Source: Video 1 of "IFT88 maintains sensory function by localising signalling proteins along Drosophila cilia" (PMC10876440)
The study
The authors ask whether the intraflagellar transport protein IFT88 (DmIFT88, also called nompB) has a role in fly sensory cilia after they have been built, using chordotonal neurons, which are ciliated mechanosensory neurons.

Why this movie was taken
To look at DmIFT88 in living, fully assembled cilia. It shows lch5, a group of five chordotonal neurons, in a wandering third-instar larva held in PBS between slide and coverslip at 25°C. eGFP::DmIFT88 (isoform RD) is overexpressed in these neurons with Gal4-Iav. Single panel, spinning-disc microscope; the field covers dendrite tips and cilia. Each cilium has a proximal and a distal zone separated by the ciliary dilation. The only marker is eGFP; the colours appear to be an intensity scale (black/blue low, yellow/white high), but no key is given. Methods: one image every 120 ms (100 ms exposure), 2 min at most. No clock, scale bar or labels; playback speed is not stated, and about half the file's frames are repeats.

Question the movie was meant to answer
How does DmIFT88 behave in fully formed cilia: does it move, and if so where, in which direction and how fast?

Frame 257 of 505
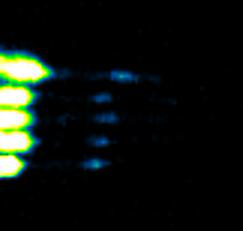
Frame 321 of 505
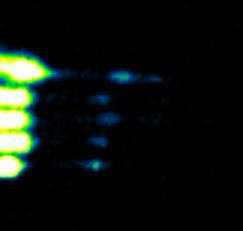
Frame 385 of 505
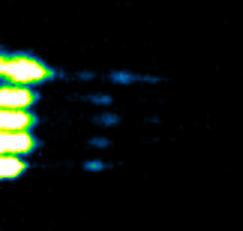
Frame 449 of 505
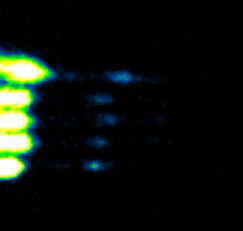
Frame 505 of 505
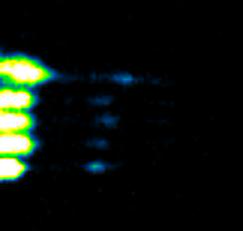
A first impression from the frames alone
A fast baseward DmIFT88 packet starts at the presumed dilation, suggesting trains can turn round there rather than only at the tip. Seen: a small packet leaves the base-facing side of the accumulation and reaches the dendrite tip in about 20 frames, against about 90 to 140 frames for tipward packets. A faint spot partway along this cilium at frame 404 fits the run. Established: dynein-2 drives return IFT, which is usually faster than outward IFT and conventionally starts after remodelling at the tip. Inference: no packet was seen arriving from the distal zone first, so the dilation itself may be a turnaround or exchange station. An unseen crossing from the distal zone remains possible. This is one event.

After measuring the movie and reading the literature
Fast baseward transport packet, origin at dilation unproven
In one of five fly sensory cilia, a faint packet of the transport protein IFT88 runs quickly from the midway swelling back to the base, as the paper already reports for such packets, but this single event cannot show whether the packet was made at the swelling or only passed through it.

What could not be tested comes first: this is one event in one of five cilia in one movie, with no dilation marker, mutant, photoactivation, raw data or second recording. Cause and mechanism are untested.

IFT trains carry proteins out along cilia and back, and are usually thought to convert at the tip. The first reader saw a fast packet leave the IFT88 accumulation midway along a fly chordotonal cilium and suggested that trains may turn round there.

The packet is real. After following drift and the cilium's curve, the kymograph of cilium 4 shows one unbroken streak from the accumulation's inner edge at frame ~399 to the dendrite tip at ~418. None of 200 frame shuffles, nor the time-reversed scan, matched it. It moves at ~1.85 px/frame. With the scale inferred from Figure 1Bii and 120 ms per frame, this is ~1.2 um/s, against 0.34-0.56 px/frame for the tipward trains fitted in three cilia.

The paper reports this class of train: 1.2 um/s, dimmer and shorter than anterograde trains, in this zone and citing this video. Figure 1Biii shows such streaks in kymographs cut from base to dilation. The event is an ordinary member of a published class.

Where it started is left open. No inbound distal track was found in the same cilium, either shortly before or in the whole movie. A test allowing for display clipping recovered 12 of 12 planted distal packets as bright as the real one, 12 of 12 at three-quarters and 7 of 12 at half. That favours a start at the dilation.

Other results pull back. About 26 px of track lie under the accumulation, and retrograde trains often stall. A dim or defocused distal train would often be missed. Cilium 1 gave a borderline distal retrograde score, one of ten distal scans, and proximal scans of cilia 1 and 3 also exceeded their nulls without a clean isolated streak. Signal just beyond the accumulation in cilium 4 faded early, for unknown reasons. The accumulation lost nothing beyond bleaching when the packet left, and no tipward train was detected arriving first, so direct reversal of a visible train is not supported. Table S4 lists earlier work with retrograde motion in both zones of fly cilia.

RempA/IFT140 is known to concentrate at the dilation, and single worm IFT-dyneins reverse all along the cilium, so reversal away from the tip has precedent. The authors suggest the dilation signal may be immobile.

Verdict: observation confirmed and already described as a class; origin undecided, roughly even. Unclipped movies with kymographs through both zones would decide it.

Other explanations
1. Distal-zone train crossing or pausing in the dilation, unseen (~50%). For: canonical tip turnaround; frequent stalls in the paper; Table S4 lists Lee et al 2018 retrograde motion in both proximal (0.12) and outer (0.77 um/s) segments of fly cilia. Against: none seen at brightnesses where 12/12 planted packets were found.
2. Noise (<2%): excluded by shuffles and time reversal.
3. Drift, movement or repeated frames (<1%): drift is a few pixels in y over the whole movie; the blob stays still while the packet crosses ~36 px.
4. Diffusing fragment from the blob (~3%): a steady one-way run argues against it.
5. Overexpression artefact in the dilation pool: not excluded for this movie, but endogenous-promoter GFP::DmIFT88 also marks the dilation in adults.

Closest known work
Nearest: PMC10876440 (source, opened): same movie and same class of fast proximal retrograde train. Left as new: only the absence of a detectable inbound distal track for 1 event.
PMC5331336 (opened): single IFT-dynein motors in C. elegans switch direction all along the cilium, no hotspot. Same: reversal need not be at the tip. Differs: single motors, not IFT-B trains, and it cites an ensemble study placing most turns at the tip.
PMC3414849 (opened): RempA/IFT140 concentrates at the chordotonal dilation (citing Lee et al 2008); fixed, no movement.
PMC10556659 (opened): NompB/IFT88 near the dilation, accumulates in btv dynein-2 mutants; fixed.
PMC9349282 (opened): RempA at the dilation, whose function is unclear; no live trains.
PMC5662288 (search abstract only): tip remodelling of Chlamydomonas trains.
Lee et al 2018, Mol Cells (not opened; not returned by three searches): live fly IFT in both zones, known here only through the source text and Table S4; it may already answer the crossing question.

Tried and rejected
First intensity conversion set noisy pixels to maximum; a check kymographs discarded. Straight paths missed the curved distal cilium in c1, c4 and c5; those distal scans were replaced by a check. The additive injections of checks ignored display clipping and were replaced by the floor-aware test of a check, which depends on a modelled sub-zero distribution. The robust scan replaced a peak-picked slope of 1.58 px/frame. A drop in the blob and a preceding tipward arrival were sought and not found.

